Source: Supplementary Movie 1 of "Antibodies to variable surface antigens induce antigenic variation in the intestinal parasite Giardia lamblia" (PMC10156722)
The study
Each Giardia trophozoite (the proliferating, surface-attaching stage) is covered by one Variant-specific Surface Protein (VSP) out of a repertoire of 136. The authors grow clones expressing a single known VSP, add monoclonal antibodies (mAbs) against that VSP or an unrelated control antibody, and test what the antibodies do to the parasites.

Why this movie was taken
It belongs to the first description of how cultured trophozoites respond to their anti-VSP mAb. The file opens with a title card, "Addition of anti-VSP mAb to Giardia trophozoites"; the rest is a single greyscale light-microscopy view with no fluorescent marker. The text cites the movie where purified mAb is used at high concentration (100 µM); the matching figure panel uses clone VSP417 with mAb 7C2, but the clone and antibody in the movie are not stated. No clock, frame interval or scale bar is given. Many of the 2006 frames are duplicates (about 395 distinct).

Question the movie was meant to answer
How do the trophozoites' position, arrangement and movement compare before and after the anti-VSP antibody is added, if they differ at all?

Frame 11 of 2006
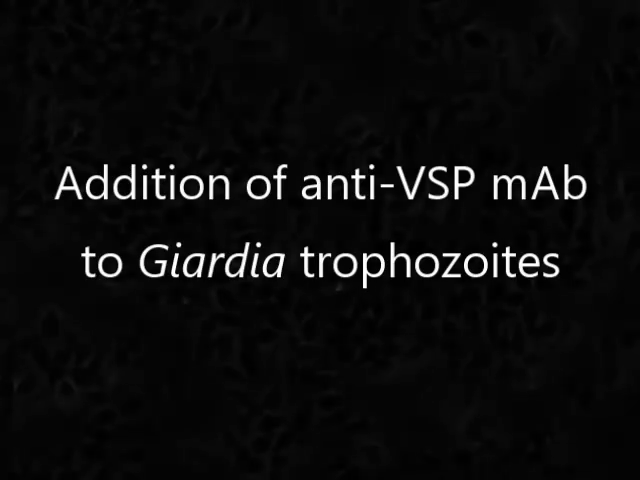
Giardia trophozoites are flagellated, pear-shaped cells that live on the surface of the small intestine without invading it. From other work, a microtubule-based ventral disc lets each cell grip a surface, while four pairs of flagella propel it and help it settle, so a healthy culture mixes attached cells with swimmers. A dense coat of one VSP covers the whole cell, flagella included. VSPs are cysteine-rich proteins held by a single transmembrane segment with a very short cytoplasmic tail, and switching to another VSP lets the parasite escape antibodies.

The experiment asks what happens when antibody engages that coat. An IgG has two binding arms and a pentameric IgM ten, so either could crosslink VSPs on one cell or bridge neighbouring cells. Binding might therefore hamper flagella, loosen attachment, clump the parasites, or do little.

The title card still covers the view, but behind it many small oval and teardrop-shaped bodies, presumably trophozoites, are faintly visible across the field, unevenly crowded yet with no obvious large aggregates. This looks like a dense, dispersed population, probably before the antibody acts, though the card does not mark the moment of addition. One dimmed frame cannot show whether the cells are attached, swimming or beating their flagella.

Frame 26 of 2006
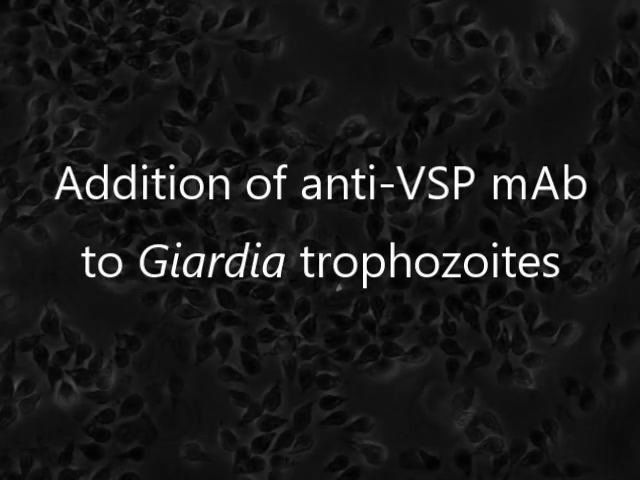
The trophozoites are still spread as a mostly single layer of separate cells, with no sign yet of a response to antibody. As the card fades, their bodies come through as teardrops, broad at the front, where the ventral disc lies, and tapering to the tail. Most are dark and sharply outlined in one focal plane, which suggests that they are gripping the surface by their discs. A few blurred cells with bright halos may be tilted or only loosely attached.

The cells gather in crowded patches separated by bare areas, and some sit in small rosette-like groups. Their outlines remain distinct and they point in many directions, so this looks more like patchy settling and local division than crosslinking, although early contacts through antibody cannot be excluded. Most cells keep their positions over these few frames, but so short a fade-in says little about motility, and flagellar beating cannot be resolved.

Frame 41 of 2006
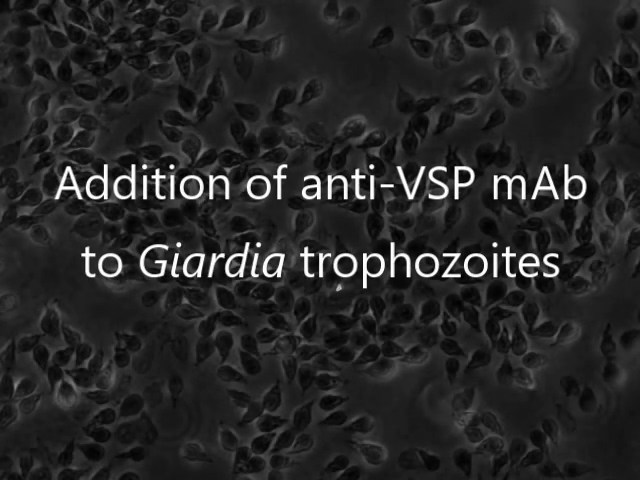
The trophozoites keep exactly the same arrangement, and nothing here can be read as a response to antibody. As the card brightens, every cell holds its place and heading, in the crowded patches, at their edges and in the sparser areas alike, and the blurred bodies gain contrast without moving. Ventral discs could hold attached cells still, but living swimmers above them would not also stand still, so this scene behaves like a photograph being faded in and says nothing about whether the parasites can move.

Its arrangement is still informative. In one rosette, several cells have their tapered tails directed toward a shared centre and their broad fronts outward, so its members are less randomly oriented than I suggested earlier. Posterior flagella touching or recent division could produce this, and so could antibody bridging. As the time of this picture relative to antibody addition is unknown, the group cannot serve as a baseline.

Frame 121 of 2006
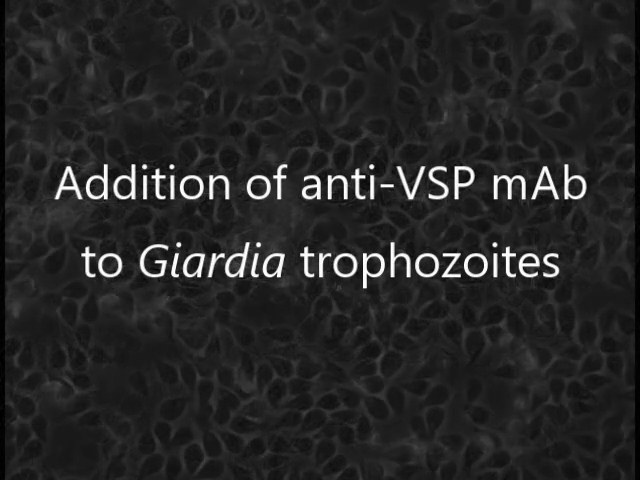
No biological change can be read from this interval, because one scene dissolves into another. The patchy cells stay exactly in place, blurred ones included, then fade while a different, denser population appears through them, so the trophozoites did not spread into the bare areas. The outgoing scene is a still picture.

The incoming trophozoites are densely settled, side by side with narrow gaps, their teardrop outlines distinct and their headings varied, although some cell-free areas already show through. This is what a well-attached, dividing culture would look like, with ventral discs holding most cells in one layer. Hazy bright bodies over some areas are probably swimmers or loosely held cells above it, and one broad, granular haze near the centre covers the area of several cells. It may be a loose mass of unattached cells or debris.

The moment of antibody addition is unmarked, so neither scene can be taken as untreated, and the overlap is too strong to judge movement.

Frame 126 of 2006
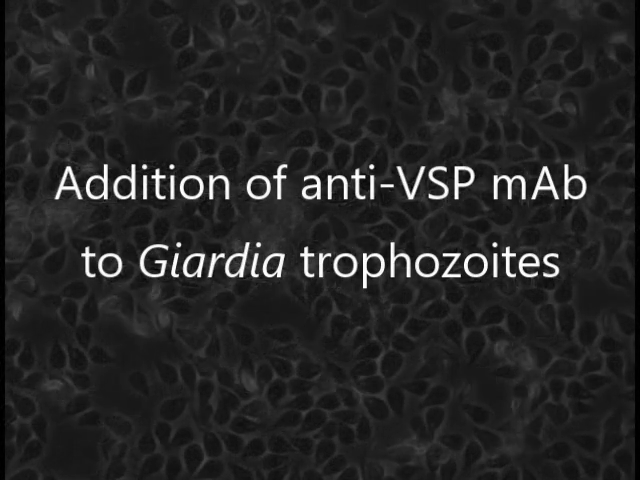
The trophozoites now appear as two populations behaving differently: a settled layer and a mobile one above it. Most dark, sharp teardrops keep both place and heading, including close-packed pairs and the cells bordering bare patches, as expected if their ventral discs hold them down. Between and over them, bright bodies change position and outline within a few frames, some becoming curved or crescent-like. These are probably unattached cells rolling and turning as they swim, showing different faces out of focus. The end of the dissolve sharpens everything, but would not by itself move these bodies while their neighbours stay put.

The broad granular haze near the centre behaves like neither, since it stays over the attached cells as one body. Elsewhere no large heap is evident, though bright bodies are denser at a few places, including one where attached cells point their tails inward. Clumping has therefore not clearly begun, but antibody addition is unmarked and flagellar beating unresolved. Several cell-free areas offer room in which later gathering or dispersal could be judged.

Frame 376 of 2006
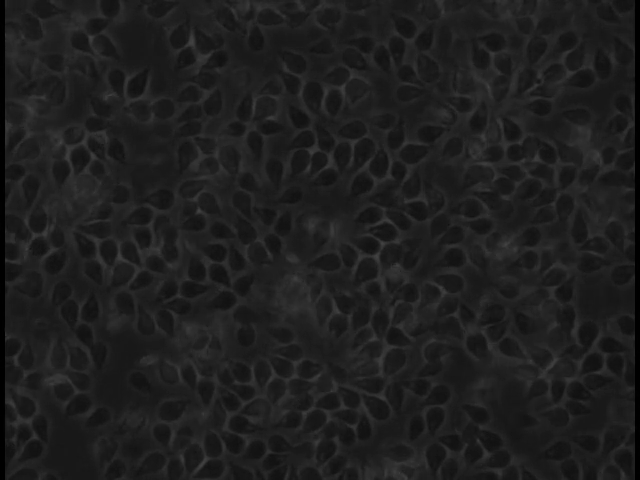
The trophozoites are probably already exposed to antibody, as a "5 min" label appears and then fades, most simply meaning five minutes after addition. The attached layer is the least disturbed part of the population. Most cells keep their place, heading and neighbours, so ventral-disc grip apparently persists even if antibody coats their VSPs.

Above the layer the parasites are busy. Swimmers appear and vanish over much of the field, so there is no broad immobilisation. Loose association is nevertheless already present. In one rosette attached cells point their tails at a shared centre, and bright, tilted cells keep turning over it throughout the clip. The granular mass near the centre stays together while it drifts about two cell lengths across settled cells that do not move, and a second haze lies over the cells near one margin. Antibody bridging could hold unattached cells in such groups, but chance crowding, division or debris could look similar, and no untreated view shows whether they were there before. The final softening is a dissolve, not a loss of swimmers.

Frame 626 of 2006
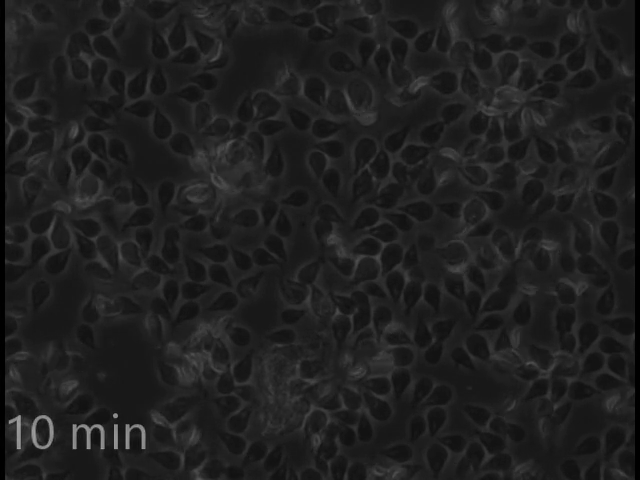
The trophozoites are now gathering into distinct heaps and rosettes, a change that fits antibody crosslinking. The scene dissolves to "10 min" in the same field, since a minority of attached cells recur in place. The tail-in rosette seen at 5 min is still at its site and carries more bright, crescent-shaped cells, so at least one cluster grew where a loose group already stood. Others, including a rounded heap and one beside a cleared patch, formed off camera. The crescents are probably cells tilted or seen edge-on after losing full disc contact.

The heaps hold their sites while their members flicker and change outline, so the cells are held together but not immobilised. Much of the remaining movement now lies inside them, and fewer swimmers roam between. Antibody arms probably bridge VSPs on neighbouring cells, with still-beating flagella (unresolved here) bringing more into contact; crowding remains possible without a control.

Most dark teardrops between clusters stay put. The granular mass has left its 5 min site, but a similar one lies further along its direction of drift and may be the same body.

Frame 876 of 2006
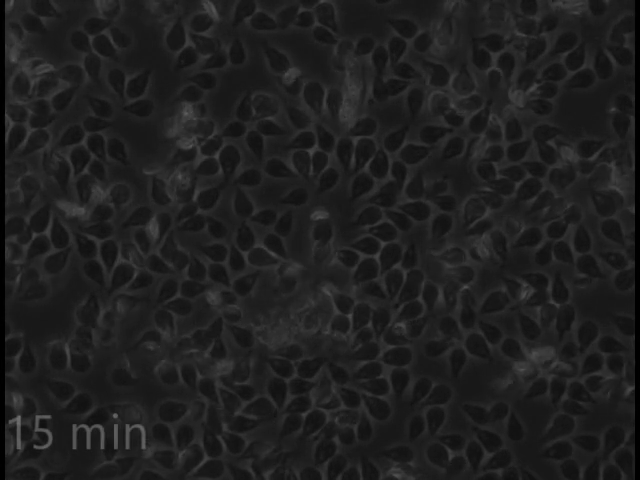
The trophozoites' clusters hold together through the rest of the 10 min clip: the heaps keep their sites while their crescent-shaped members turn, and the rounded heap tightens slightly. A lone bright cell appearing in the bare patch suggests that some parasites remain free.

After a dissolve to "15 min" the field is the same, but it looks less changed than at 10 min. The rounded heap is absent, bright clumps are smaller, and settled teardrops occupy part of the patch that was bare. Read in label order, clusters have broken up and cells have resettled. Yet the settled layer matches the 5 min clip better than the 10 min clip does: about 30% of the sharp teardrops from late in the 5 min clip recur here in place and heading, against 12–17% in the 10 min clip. The granular mass, too, lies between its 5 and 10 min sites. Dispersed cells would hardly return to their former places, so these two clips were more probably shown or labelled out of order, and the apparent break-up is no evidence that bridging reverses.

Some attached cells point their tails at a shared centre, and most cells still keep their disc grip.

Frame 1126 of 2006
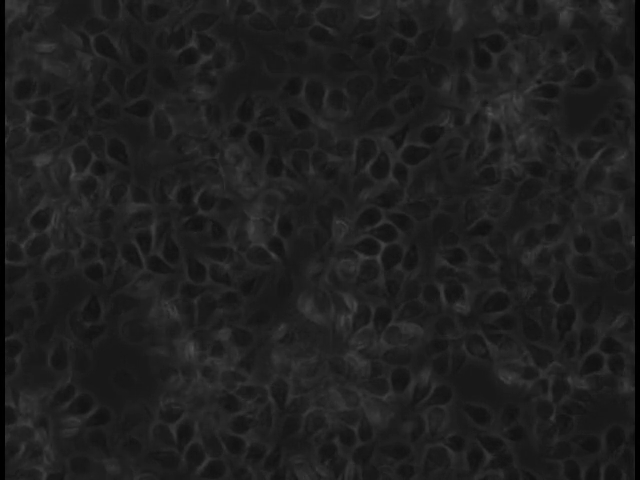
The trophozoites' attached layer is loosening locally during the 15 min clip, while small gatherings of tilted cells last longer than a passing swimmer would. Beside the lower bare patch, a few settled teardrops shift or leave and the clear area widens, while bright, crescent-shaped cells roll along its edge. Those parasites have probably lost full disc contact but can still move. At the tail-in rosette next to the upper bare patch, bright cells hold together in a spoke-like fan as individual members turn. Antibody bridging of VSP coats could keep them together against their own flagellar beating, though crowding remains possible.

Nearby attached cells, including a trio with touching tails, barely move, so disc grip is not lost generally. The granular mass drifts about two cell lengths over the layer in one piece, in the same direction as during the 5 min clip, and ends short of where such a mass lay at 10 min. It could be an out-of-focus clump or debris.

At the end two scenes overlap in a dissolve, so the apparent crowding, blurring and larger clearing there cannot yet be read as a response.

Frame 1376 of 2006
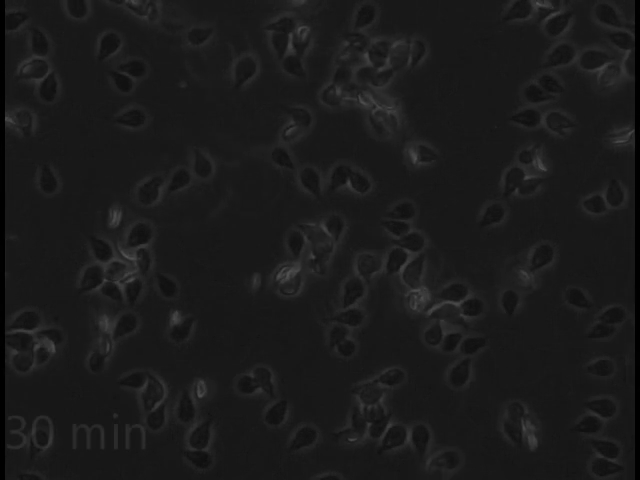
The trophozoites are now grouped with more free surface around them, which makes antibody bridging of their VSP coats more likely and weakens crowding as the explanation. In the 20 min clip, heaps of bright, tilted cells keep their sites beside enlarged clearings while their members turn. Persistent heaps cover about 17% of the field, against roughly 8% at 5 min, and movement outside them has fallen to about a third of its 5 min extent. The settled layer resembles the 10 min clip more than the 15 min one, again suggesting that those two were out of order. One bundle at the edge of a clearing resolves into separate crescents without dispersing, so these parasites still move but apparently cannot escape one another. Attached cells stranded inside a clearing barely move, so disc grip persists.

At 30 min the scene is far sparser. Many remaining cells sit in small clumps, some with dark, settled cells ringing tilted ones, although singles and pairs persist. Crosslinked cells may have pulled one another off the surface. However, no cells recur, so this is probably a different field and the drop cannot be counted as detachment.

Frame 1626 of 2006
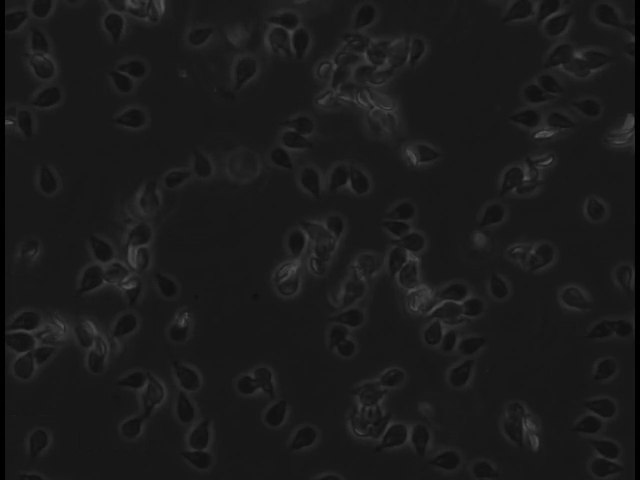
At 30 min the trophozoites are held in stable clumps but remain alive and motile, which fits antibody tethering better than paralysis. The large heap and smaller rosettes keep their sites throughout the clip while their bright, tilted members turn and flex in place. Several tilted cells also stay against single settled neighbours far longer than a passing swimmer would. Flagella probably still drive these movements, while antibody bridging VSP coats limits escape; late division could explain some pairs.

Clumps apparently still capture free cells. Bright, rolling parasites approach the rosette at one margin, and by the end tilted cells fill much of the gap between it and a neighbouring group, though I infer their identities between views.

Capture is not universal. Beside an attached cell, an edge-on trophozoite rotates, rounds up and settles as a dark teardrop, so disc attachment can apparently still form. Other settled cells shift or leave, and blurred bodies persist above the layer. Most isolated teardrops stay put, so clumping here does not require wholesale detachment.

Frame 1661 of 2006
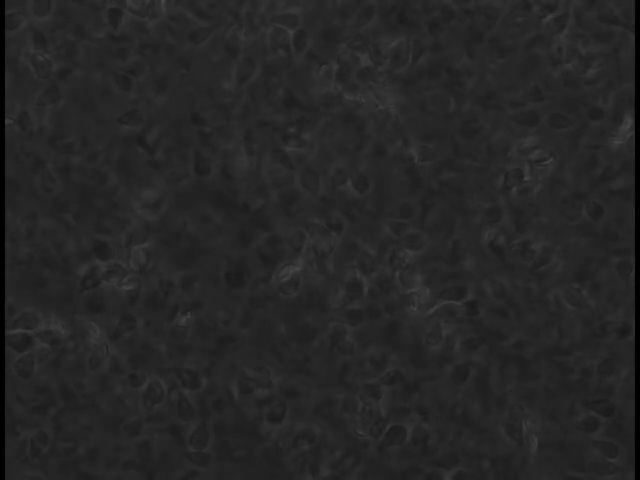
The trophozoites' clumps remain held together to the end of the 30 min clip, with no sign of break-up or general paralysis. The large heap and the rosettes keep their sites while tilted members still change outline, and most settled teardrops do not move, so disc grip persists alongside cell-to-cell tethering. Free cells have not all been captured: a blurred body comes and goes beside the chain of cells at one side, and another brightens next to the lower rosette, probably swimmers above the layer. A hazy body stays at the tail of a single attached cell, perhaps tethered there.

The clearings then fill with faint, crowded outlines, but the 30 min cells fade in place, so this is a dissolve to a much denser population and not regrowth or dispersal. Whether it is a later time, another field or an untreated comparison is not yet shown, and its clumping and motility cannot be judged through the overlap.

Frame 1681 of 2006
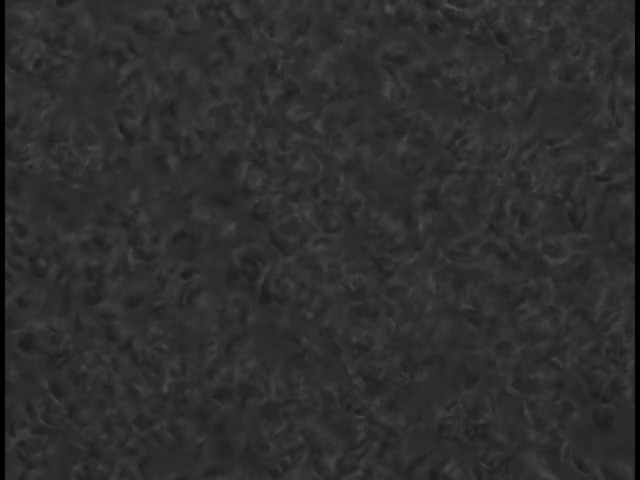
The trophozoites now coming into view form a dense crowd spread fairly evenly over the whole field, unlike the separate heaps and rosettes at 30 min. As the last 30 min cells fade, the crowding remains, so it belongs to this new scene and not to the overlap. Curved, crescent-like outlines point in many directions with only small, irregular gaps between them, and few bodies show the dark, complete teardrop of a disc-attached cell. Many parasites may therefore be tilted, swimming or stacked above the surface. No bounded aggregate stands out, so antibody bridging is not needed to explain this view: a culture grown dense would look similar, and dimness or defocus could hide settled cells beneath.

No time or treatment label is visible, so this cannot yet be called a later stage of the response. Some outlines persist while others change over the last few frames, but the dissolve is still too faint to separate cell movement from fading.

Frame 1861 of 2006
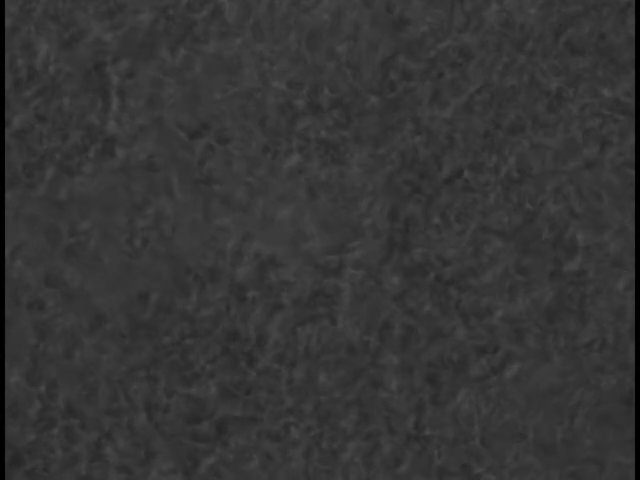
At 48 h the trophozoites are dense and still actively moving, so prolonged exposure, presumably counted from antibody addition, has not killed or paralysed the culture. Crescent-shaped and rounded bodies turn, change outline and replace one another throughout the crowd, and even the small gaps between them open and shift. The pattern is largely remade within a short stretch of the clip, whereas the 30 min field changed little over the same number of frames. Few groups hold their sites, and few dark teardrops stay put as disc-attached cells would. Many parasites are therefore probably tilted, swimming or stacked above the surface, with beating flagella (unresolved here) stirring the mass.

Antibody bridges could still link cells into a loose, churning mass, but a free-swimming crowd fits at least as well. Two days would allow several divisions, which could explain the density if this is the same culture. Antibody dilution by growth, loss of bound antibody or VSP switching might each relax the bridging; in other experiments antibody-labelled vesicles and membrane protrusions form on such clones within 30 min (PMC11430593). No marker tests this here. The final blurring, with larger blank areas showing through, is a dissolve and not cell loss.

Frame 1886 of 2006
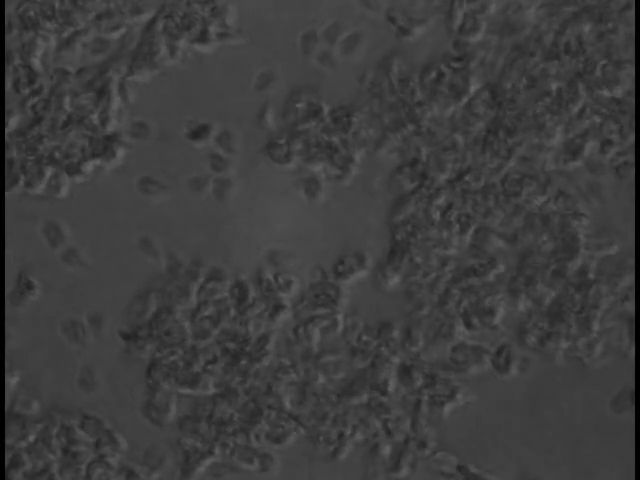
The trophozoites in this new view are massed into large, sharply bounded aggregates, the most extensive clumping so far, as expected if antibody bridges VSP coats across many cells. The 48 h crowd has dissolved away, so these aggregates did not condense out of it on camera. Curved, overlapping bodies fill them in many directions, so most members are probably tilted or stacked, without full disc contact.

The aggregates' margins hold as the scene emerges, while fine detail inside them changes; members may still be turning, though the fade-in blurs this. In the clear lanes, teardrops lie singly or in small groups. Most keep their places over these few frames, so some cells apparently still grip the surface and remain outside the aggregates.

No label yet gives this scene's time or treatment, so it may be later or simply another field.

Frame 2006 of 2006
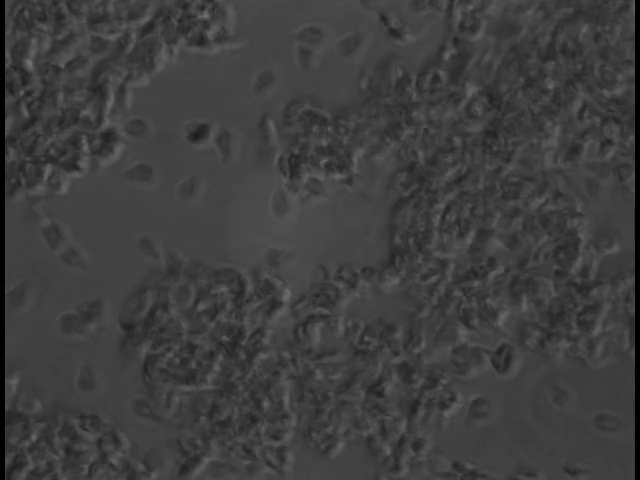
At 72 h the trophozoites are held in large aggregates yet remain motile, so lasting antibody bridging of VSP coats fits better than killing or general paralysis. The masses barely move their margins throughout the clip while their crowded, tilted members flicker and turn inside, probably driven by flagella that cannot escape the mesh. Neighbours rearrange far more slowly than in the churning 48 h crowd.

Around the masses, single cells join and leave groups. A dark, tilted cell tumbles across a clear lane, reaches a small attached group and stays against it, as if captured by contact. Another, touching a neighbour's tail, works loose, curls, rolls across the central lane and disappears into the margin of an aggregate. Capture is not one-way: a teardrop at the edge of the smallest aggregate moves outward into the lane near the end. An end-to-end pair and several teardrops stay put, so free movement and disc grip both persist.

Since 48 h looked looser, clumping may have returned or simply vary between fields. Overgrowth could also crowd cells; without an untreated control or a view before addition, the movie cannot exclude it.

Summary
Giardia trophozoites grip surfaces with a ventral disc, swim with flagella and carry a dense VSP coat. Antibody with two or more binding arms could bridge coats on neighbouring cells, so flagella would bring cells together and bridges would keep them there. The title scene is a still picture. At 5 min (frames 126–376) most cells form a settled layer under many swimmers, with a tail-in rosette and a drifting hazy mass already present. At 10 min (frame 626) tilted cells gather in heaps and rosettes. The clip labelled 15 min (frames 876–1126) shows smaller heaps, but its settled cells and hazy mass place it between the 5 and 10 min clips, so these two are probably out of order. At 20 min heaps are largest, border enlarged clearings, and fewer cells roam. At 30 min (frames 1376–1661) a sparser, probably different field holds stable clumps whose members still turn. At 48 h (frame 1861) the crowd is dense, even and churning. At 72 h (frames 1886–2006) large, sharply bounded aggregates dominate, with moving cells inside and around them. Lasting cell-to-cell tethering without general killing or paralysis fits best. Serum from animals immunised with VSPs agglutinates trophozoites, whereas serum against an internal protein leaves them unaffected (PMC5707882), but bridging is inferred here.

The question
The movie answers this partly. After antibody, the trophozoites change from a mostly settled layer with roaming swimmers at 5 min to local clumps by 10–30 min and massive aggregates at 72 h. In the one recurring field, persistent heaps grow from about 8% of the area at 5 min to 17% at 20 min, while movement outside them falls to about a third. Position changes unevenly: many cells keep their disc grip, while others tilt, leave or join clumps. Movement persists throughout, but clumped cells mainly turn in place. The "before" half is missing: no moving view is labelled untreated, so 5 min is only an early reference. Without a control antibody, and with other fields from 30 min on, growth and crowding remain alternatives, especially at 48–72 h.

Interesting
1. The early progression looks reversible only because of the 10 and 15 min labels. About 30% of late 5 min settled cells recur in the 15 min clip but only 12–17% in the 10 min clip, and the 20 min layer resembles the 10 min one more. With these clips exchanged, heap growth and loss of roaming cells both become steady. Confidence is high that the layout lies in that order, moderate that the clips were mislabelled. The original file times, or one continuous recording, would settle it.

2. One tail-in rosette is present at 5 min and stays at its site while bright, tilted cells collect there through 20 min. Posterior ends or flagella may be early contact points that seed clumps, though division or chance contact could also do this. Confidence is moderate for the growth, low for the cause. Fast imaging with labelled antibody, whole or as monovalent Fab, against a control antibody would test it.

3. Many cells keep their disc grip among clumps, and at 30 min one tilted cell apparently settles, while at 72 h cells both join and leave groups. Tethering and attachment may be largely separable, and bridges breakable. Flagellar beating is not directly needed to stay attached (PMC3150270). Confidence is moderate for persistence, low for the rest. Tracking single cells under flow, and staining free and clumped cells for the original VSP and bound antibody, would test it.

